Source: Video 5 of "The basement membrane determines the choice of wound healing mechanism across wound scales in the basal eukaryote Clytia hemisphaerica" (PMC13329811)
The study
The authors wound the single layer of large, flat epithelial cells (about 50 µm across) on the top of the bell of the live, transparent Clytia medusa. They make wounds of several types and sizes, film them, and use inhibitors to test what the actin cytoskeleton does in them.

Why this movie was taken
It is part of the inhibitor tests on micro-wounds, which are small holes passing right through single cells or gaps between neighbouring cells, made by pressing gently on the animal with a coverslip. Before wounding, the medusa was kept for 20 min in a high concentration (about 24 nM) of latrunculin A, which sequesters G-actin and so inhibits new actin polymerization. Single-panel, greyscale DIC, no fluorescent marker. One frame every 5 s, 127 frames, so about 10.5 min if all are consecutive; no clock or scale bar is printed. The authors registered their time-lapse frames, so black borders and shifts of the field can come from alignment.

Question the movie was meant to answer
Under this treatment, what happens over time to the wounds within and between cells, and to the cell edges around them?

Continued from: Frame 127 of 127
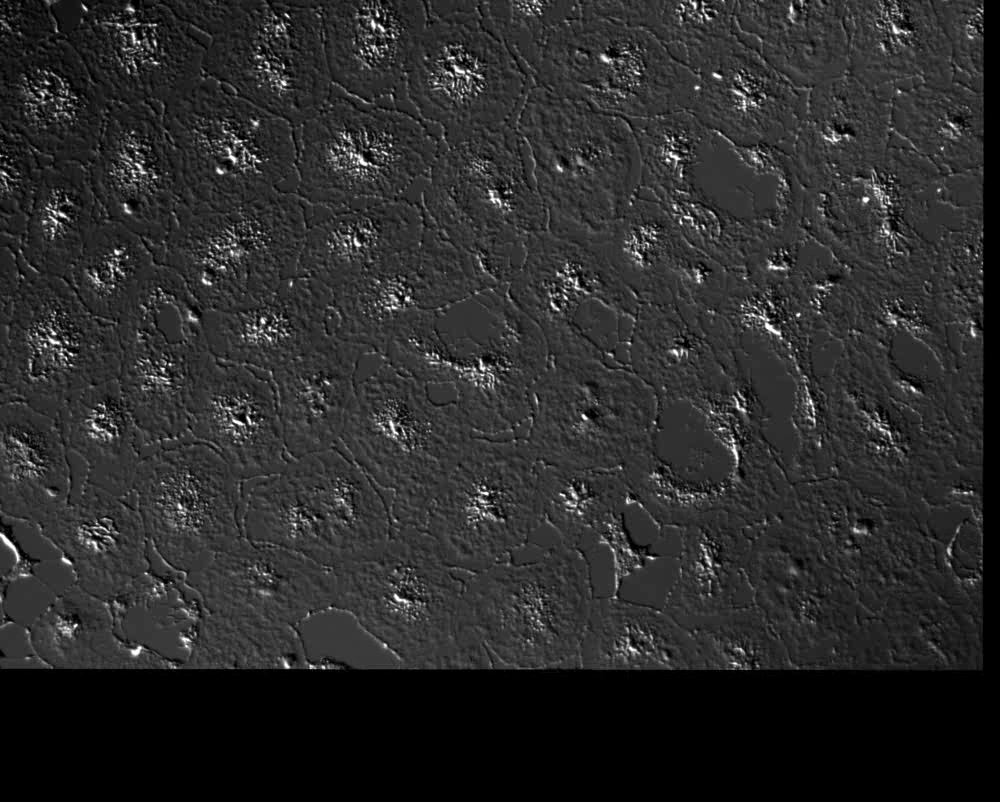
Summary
The Clytia bell epithelium is a sheet of thin, flat cells on a basement membrane over mesoglea. Untreated cells crawl across gaps with lamellipodia and then contract actomyosin cables (PMC5735930). Under high latrunculin A, which sequesters G-actin, both are missing: from 0 to 10.5 min no lamellipodium and no even, ring-like narrowing is visible at any wound. The large granule-ringed hole, the elongated wound and the gaps around the remnants stay open, although the crescent gap is increasingly cropped by the image border.

The sheet is not wholly static. Rims of perforated cells deform from about 2 min. The upper oval wound turns kidney-shaped and its clear floor grows by about a third, mostly before 7 min, partly because debris leaves it. The elongated wound grows by roughly an eighth, and another oval wound loses about a quarter as its granular rim settles inward. At about 7 to 8 min a corner between cells opens sharply, and a pocket extends beside the smaller round hole. Other smooth patches narrow, so the smooth area of the sheet as a whole hardly changes. Focus may account for part of the sharpening of borders.

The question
Wounds within and between cells fail to close for 10.5 min. Companion movies make this a real failure: untreated micro-wounds mostly close in about 2 min, blebbistatin-treated ones close by lamellipodia, and cytochalasin B or low latrunculin A ones close by ring contraction without lamellipodia. Either mechanism can suffice, so failure here suggests that both are lost at the high dose. Cell edges do not advance. Most hold their position, while some thin margins and rims slowly lose ground, and there is no sheet-wide tearing. Drug washout and a vehicle control would separate the block from general toxicity.

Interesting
First, a corner gap and a pocket open at cell contacts away from the gaps around the remnants, but other patches narrow. Intact contacts may need continuous actin turnover; in MDCK cells, blocking Arp2/3 leaves spaces between neighbours (PMC10173786). I am moderately sure of these sites, less sure that it is general. Membrane and junction labels with z-stacks, in treated unwounded animals, would test it.

Second, coarse granules are gathered around nearly every nucleus from the first frame, much more than in the untreated, blebbistatin or cytochalasin B movies. Loss of the cortical network might let cytoplasm collapse toward the nucleus and leave the margins thin. In at least one intact cell the granules then shrink to a few clumps. My confidence is low, since animals and optics differ. Granule tracking before and after adding the drug, with and without nocodazole, would test it.

Third, cells with large holes persist for the whole movie with granular rims, without visible collapse. Their membrane may have resealed around the hole independently of actin assembly. The persistence is clear, but resealing and survival are guesses. A membrane-impermeant dye, calcium imaging and later drug washout would show whether these cells are sealed and can recover.

